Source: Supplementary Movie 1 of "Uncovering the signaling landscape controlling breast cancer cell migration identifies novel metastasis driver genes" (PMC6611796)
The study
The authors use an imaging-based RNAi screen in two human triple-negative breast cancer cell lines, Hs578T and MDA-MB-231, to ask which signaling genes affect how tumor cells migrate.

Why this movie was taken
It is a live recording of the phagokinetic track assay used for the screen, here with MDA-MB-231 cells; no siRNA or drug is mentioned for this movie. Cells are seeded on fibronectin carrying a thin layer of small latex beads. Cells can take up beads by phagocytosis, so the state of the bead layer serves as the record of cell movement. The images are greyscale, apparently transmitted light, with no fluorescent marker described. 10x objective; each frame is a 2x2 stitch of neighbouring fields, so the seams are not separate conditions. One frame every 4 min, 149 frames, about 9.9 h by calculation; played at 10 frames per second. No clock or scale bar is visible.

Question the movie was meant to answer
How do individual MDA-MB-231 cells behave on the bead layer over time, and what, if anything, happens to the beads around them?

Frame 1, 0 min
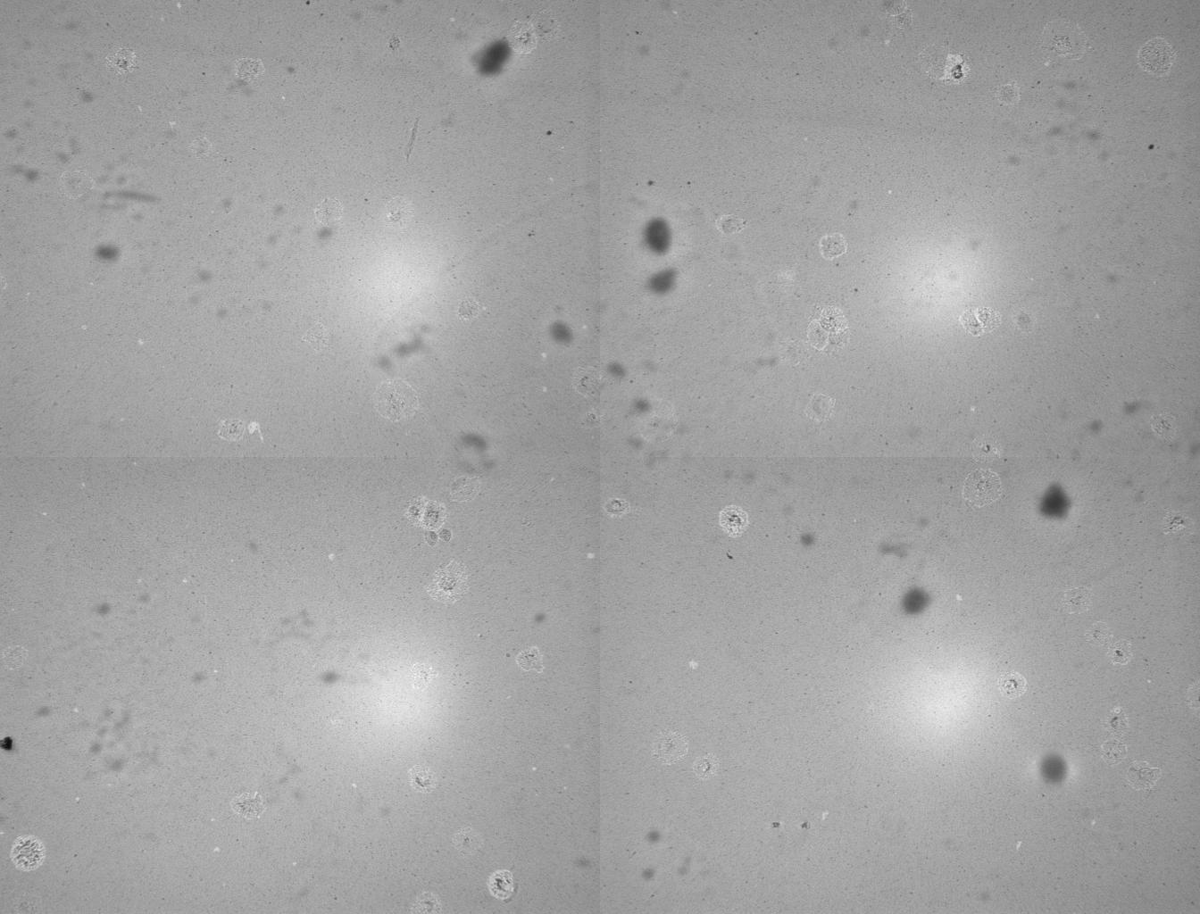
MDA-MB-231 cells are mesenchymal-like breast cancer cells that usually migrate singly. Here their integrins can grip the fibronectin beneath a thin lawn of latex beads. In such cells, actin polymerisation pushes a lamellipodium forward, new adhesions transmit traction, and actomyosin contraction pulls up the rear. The same actin machinery drives phagocytosis, so a cell that crosses the lawn can engulf beads or sweep them onto its surface, leaving bare substrate that records where it has been. The assay therefore asks how far, how straight and how continuously each cell moves, although a cleared area also depends on bead removal and cell spreading, not on locomotion alone.

At this point the cells seem to have attached and begun to spread, but show little sign of having travelled. They sit sparsely, mostly alone with a few pairs and small clusters, as round or slightly irregular discs with no consistent front and rear. The finely speckled bead layer is nearly continuous between them, with no long cleared paths; only one dark cell near the top right already lies beside a small smooth patch, possibly its first clearing. Some discs are broad and faint, others compact and grainy, which could reflect spreading or simply focus. The grains could include beads already collected at the cell, but organelles would look similar, and one frame cannot separate them.

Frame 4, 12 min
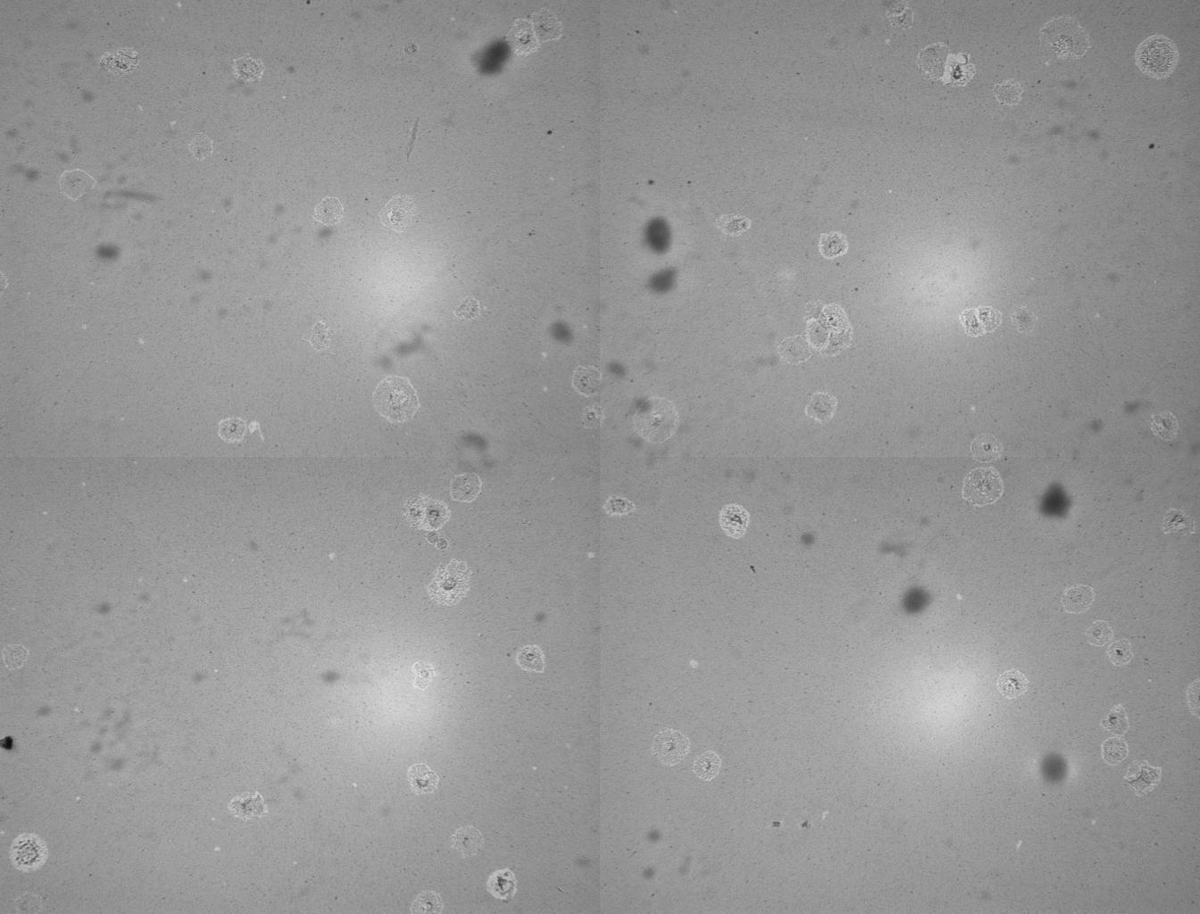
The cells are still mostly anchored where they landed, probing their surroundings with their edges rather than travelling. Nearly every cell keeps its centre and its neighbours, and no long path opens behind any of them. That is plausible for 12 minutes: in other work MDA-MB-231 cells typically crawl at some tens of micrometres per hour, so a track longer than the cell itself is not yet expected. The dark cell near the top right is the furthest ahead: its body sits at one side of a smooth, bead-free-looking patch about as wide as itself, so it has probably begun to collect beads.

A few cells change shape. One near the top left and another just below the central seam go from roundish to elongated, and some margins become more irregular. Probably local actin-driven protrusion is beginning to break the symmetry of the spread disc, but neither of these cells has yet moved off along its new long axis.

Cell borders sharpen across the whole field between 4 and 8 minutes, which fits a focus shift better than synchronous spreading. Bead uptake by the other cells remains unresolved.

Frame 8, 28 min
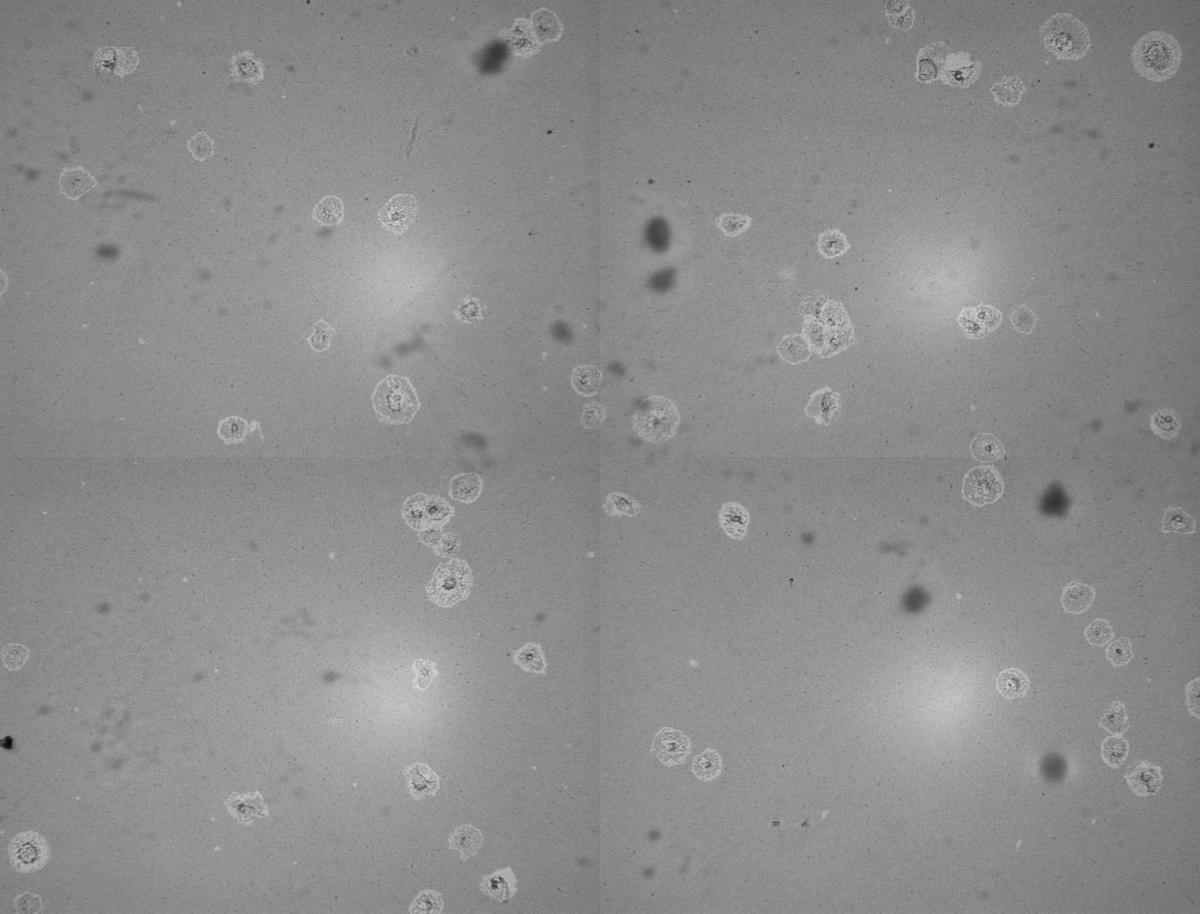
Most cells are still spreading and starting to polarise, with protrusion running ahead of locomotion, while a few begin to clear beads. Two small, compact bodies beneath the doublet just below the central seam widen steadily into flat discs, most clearly between 12 and 20 min. They are therefore probably late-spreading cells, with actin pushing the margin outward as new integrin adhesions hold it to the fibronectin.

Elsewhere, smooth rims become angular. A cell at the far left grows a point on one side, several others become wedge-shaped, and one at the lower edge pushes out irregular corners. Such corners suggest that adhesions now anchor parts of the edge while cortical tension pulls in the stretches between them.

The first short clearings appear. The upper-left cell's grainy body now lies to one side of a pale patch it has just covered, a cell at the lower edge leaves a pale crescent, and the patch beside the dark top-right cell widens. The neighbour of that top-right cell does the opposite: it draws its spread margin inward and its outline becomes dark and compact. Elsewhere a darker, grainy centre inside a paler rim would fit beads gathered inward, but also a thick nuclear region ringed by thin lamella, and focus contributes.

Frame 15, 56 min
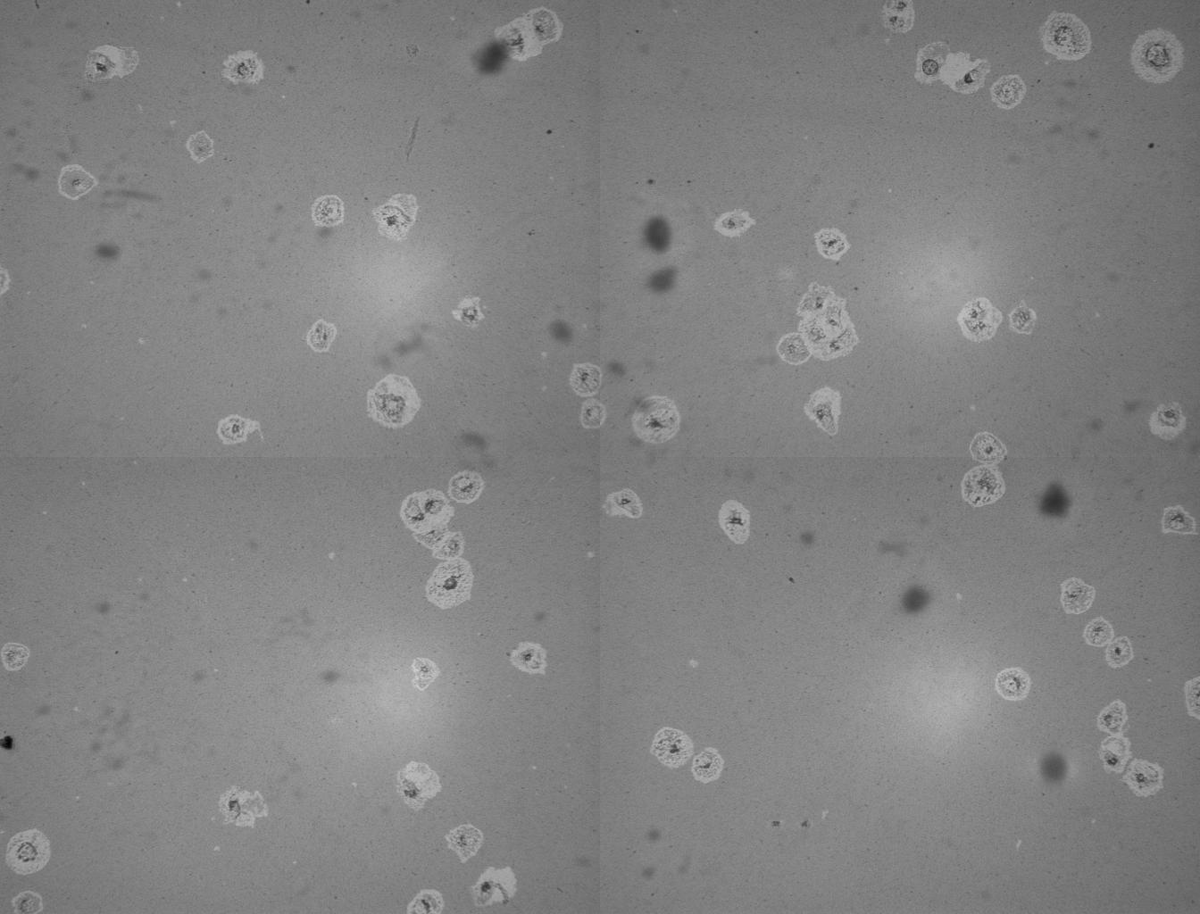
Several cells are now stripping beads from the substrate and drawing them inward, which begins the bead record. At the lower edge, in the pair near the top right and in the upper-left cell, a smooth pale patch has enlarged while the dark, grainy body sits to one side. Bead-free fibronectin beside a bead-laden cell explains this well; in the published version of this assay, tracks are the brightest pixels and bead-loaded cells the darkest [PMC2195451]. Probably actin-driven protrusions catch beads and retrograde flow carries them toward the nucleus, though these images cannot separate engulfed from surface-bound beads.

One cell has left the migration programme. In the top-right pair, the neighbour of the clearing cell pulls in its margin and is a smooth, dark-rimmed sphere from about 36 min through 56 min, leaving its old footprint pale around it. This fits mitotic rounding, in which adhesions loosen and cortical actomyosin tightens, although it has not yet divided.

Elsewhere displacement remains within about one cell width, and no long track has formed. The large round cells at the top right corner barely change, so activity varies between cells. A doublet right of centre now shares one rounded outline, which could be close contact or merged clearings and is not evidence of fusion.

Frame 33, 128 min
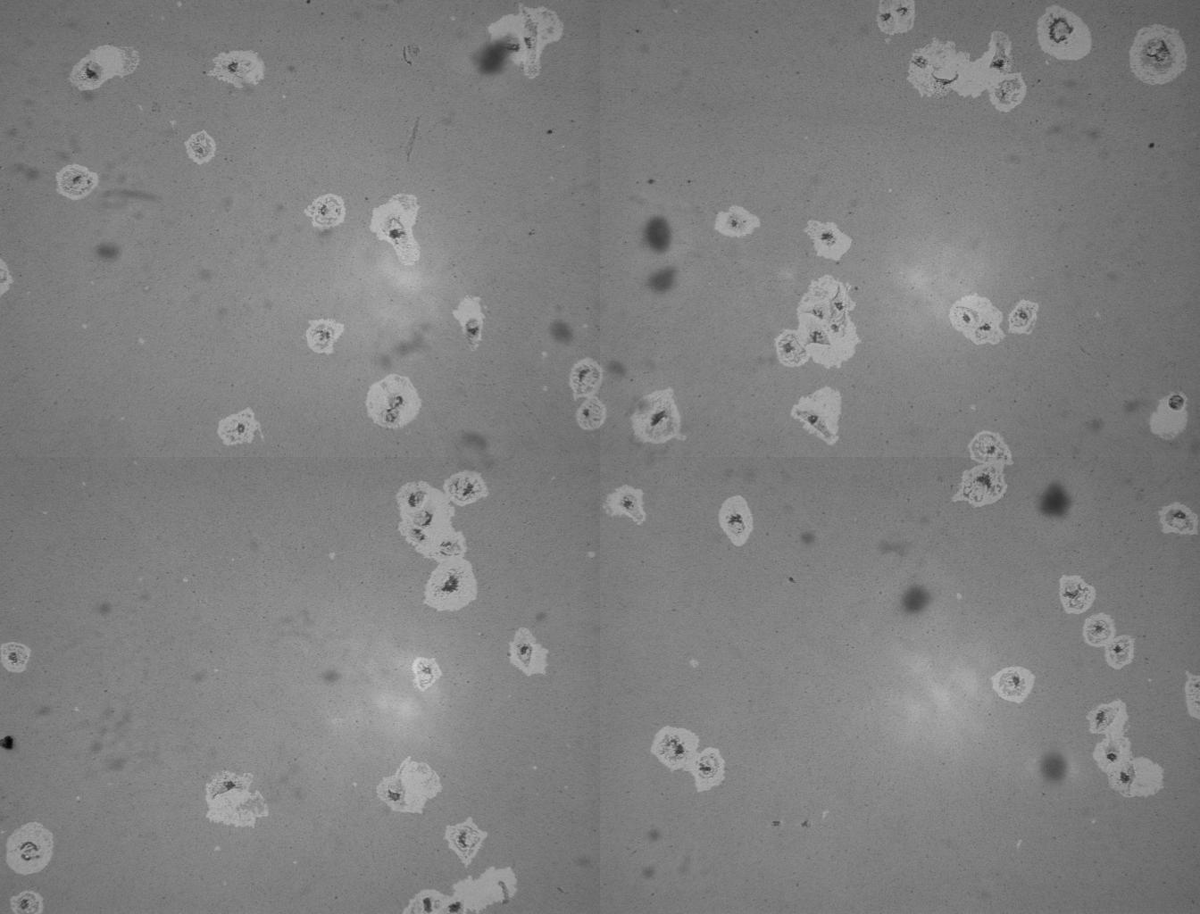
The cells are now turning bead removal into a lasting record, and divisions show that this record is separate from the cell body. The sphere in the top-right pair pinches into two by 64–68 min, and its daughters flatten again by about 80 min. The large cell just above the central seam on the left follows: it is a compact, dark-rimmed sphere from about 80 through 108 min and two bodies at 112 min. Both sequences fit mitosis: adhesions loosen, cortical actomyosin rounds the cell, and cytokinesis separates the daughters after about half an hour. A third cell, at the right margin above the seam, has been round since about 96 min but is still single. The central-left mother's broad pale disc persists unchanged, so much of it must be bead-free substrate rather than thin lamella.

Elsewhere, cells begin to move off their clearings. At the lower edge, near the top left and in the lower right trio, the grainy body sits to one side of a smooth patch, and a cell left of centre lengthens its clearing downward. Most tracks are still only one or two cell widths long, and neighbouring clearings merge, so cleared area does not map one-to-one onto cells. The top right corner cell hardly travels, although its grains gather centrally, probably by bead transport inward.

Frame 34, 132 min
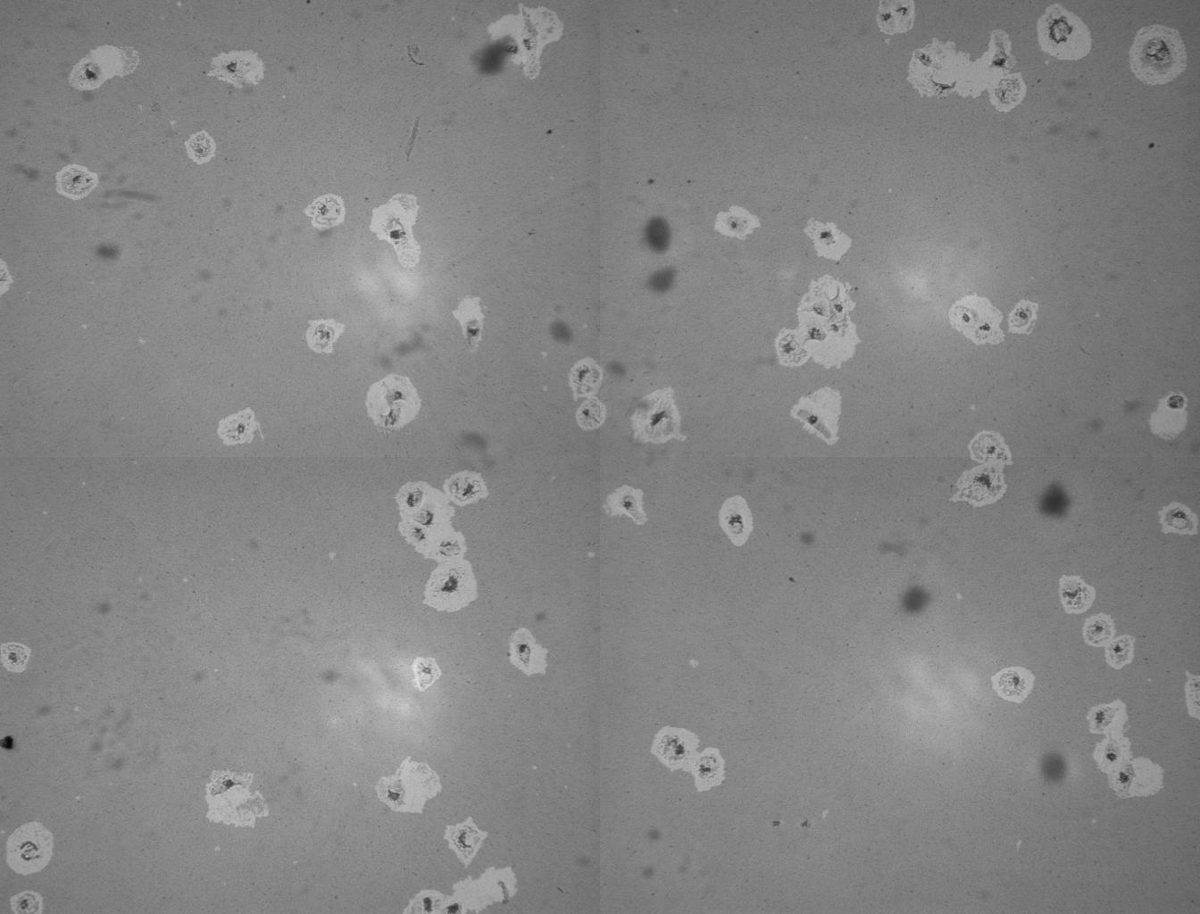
The two daughters of the central-left division are moving apart and seem to be spreading again inside the clearing their mother left. Their dark bodies sat close together near the centre at 128 min. Now the gap between them is wider, smooth pale lobes flank them, and the lower daughter reaches the clearing's lower margin. This fits mitotic exit: cortical tension relaxes, Rac- and Arp2/3-driven protrusion probably resumes, and integrins grip the fibronectin again. Both daughters hold dark grains, which could be beads shared out at division, though condensed cell contents would look similar. The disc's outline barely changes, so this movement adds almost nothing to the bead record: cells crossing already bare substrate leave no new trace.

Elsewhere, four minutes brings only small edge adjustments, such as the cell at the far left margin becoming more angular. The round cell at the right margin is still a single body, about 36 minutes after rounding. Clearings neither refill nor lengthen appreciably, consistent with slow crawling and lasting bead removal.

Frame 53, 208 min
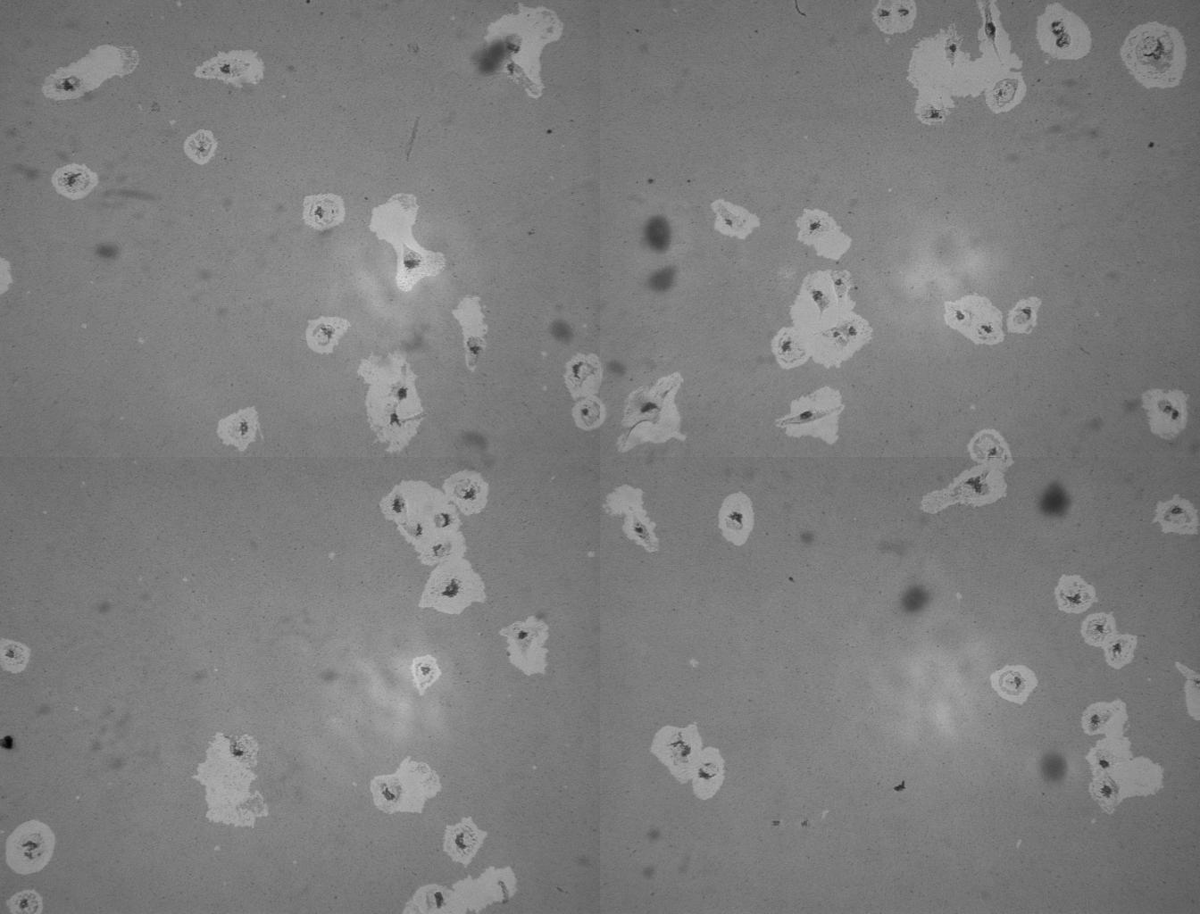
Some cells have now shifted from clearing beads around themselves to directional crawling, while two more divide. The upper-left cell extends its track away from its start, its grainy body near the leading end. The cell left of centre continues downward behind a broad, angular front, while the lower-left cell advances the other way and leaves a wide, smooth patch. Probably Rac- and Arp2/3-driven protrusion now stays on one side long enough for rear contraction to follow.

The round cell at the right margin pinches in two at about 136–140 min. Beside the top-right corner cell, another disc-shaped cell gathers its grains into a compact sphere by about 164 min and cleaves at 192–196 min. In both, the wide clearing stays behind as the cell rounds.

The central-left daughters reach opposite ends of their mother's clearing by 156 min and push past its margins, then from about 176 min their dark bodies return toward each other. The clearing stays elongated, so their outward movement did add to the record, unlike the first minutes I described, but the return over bare substrate erased nothing and added little.

Several isolated round cells, including the top-right corner one, still barely travel, so motility differs widely within one cell line.

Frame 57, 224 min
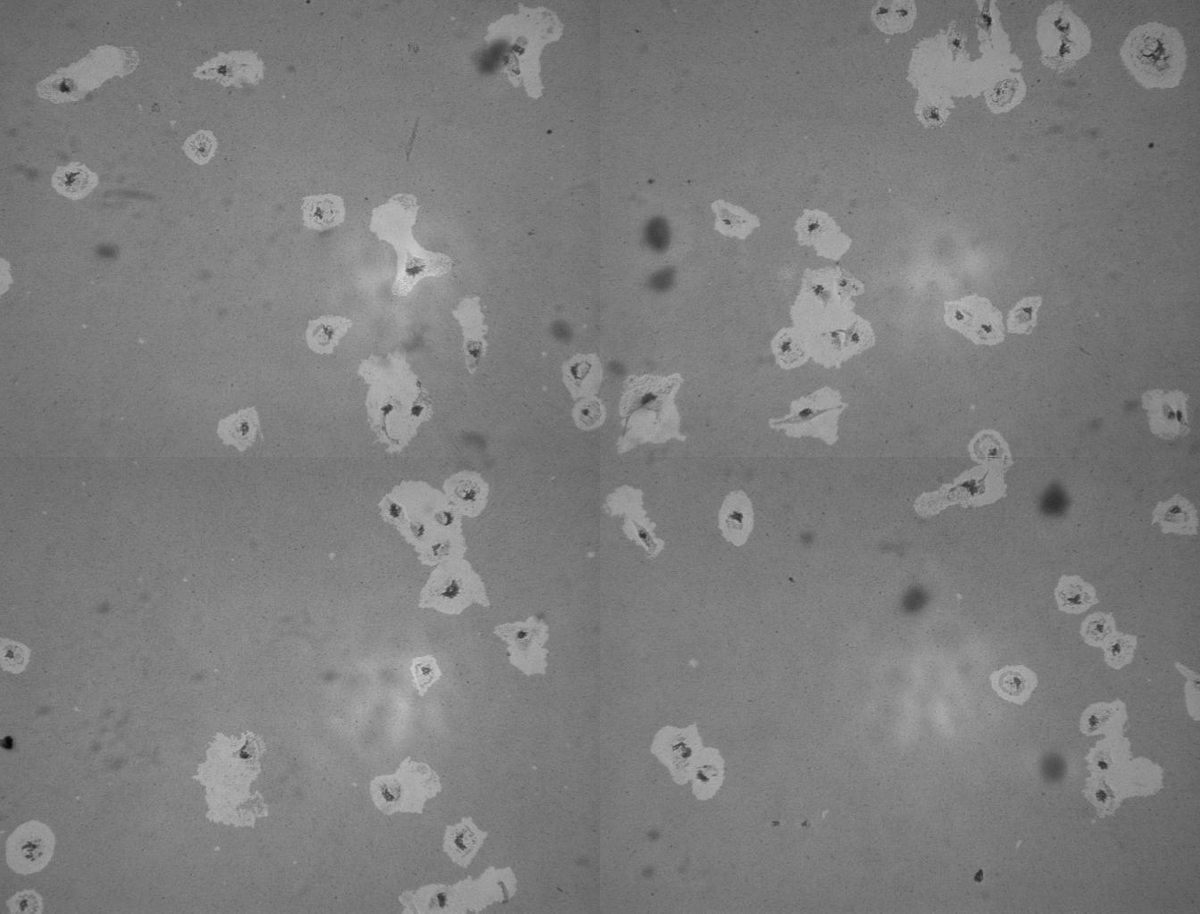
Crawling continues, and its contribution to the bead record now depends on whether a cell pushes into the lawn or crosses bare fibronectin. The broad, crescent-fronted cell just above the central seam, right of the midline, sweeps its edge up and left, filling in a whole bead-covered wedge in 16 minutes as its dark body follows. Probably wide lamellipodial protrusion catches beads while its other adhesions hold.

The central-left daughters do not stay together: their bodies swing from stacked to side by side, and one presses into the right margin, which bulges and becomes grainy, so new beads are probably being collected there. Their earlier return was a turn, not a settled reunion.

The cell left of centre now has two prongs, rightward and downward-left, which suggests competing fronts rather than the single stable front inferred earlier. The upper-left cell, by contrast, keeps its direction and inches onward.

Near the top right, the two daughters that cleaved at about 196 min draw apart, and from about 216 min the lower one spreads a grainy lobe past the mother's clearing. Mitotic exit therefore restarts protrusion, and with it bead removal, within about 20 minutes. Many isolated round cells remain stationary.

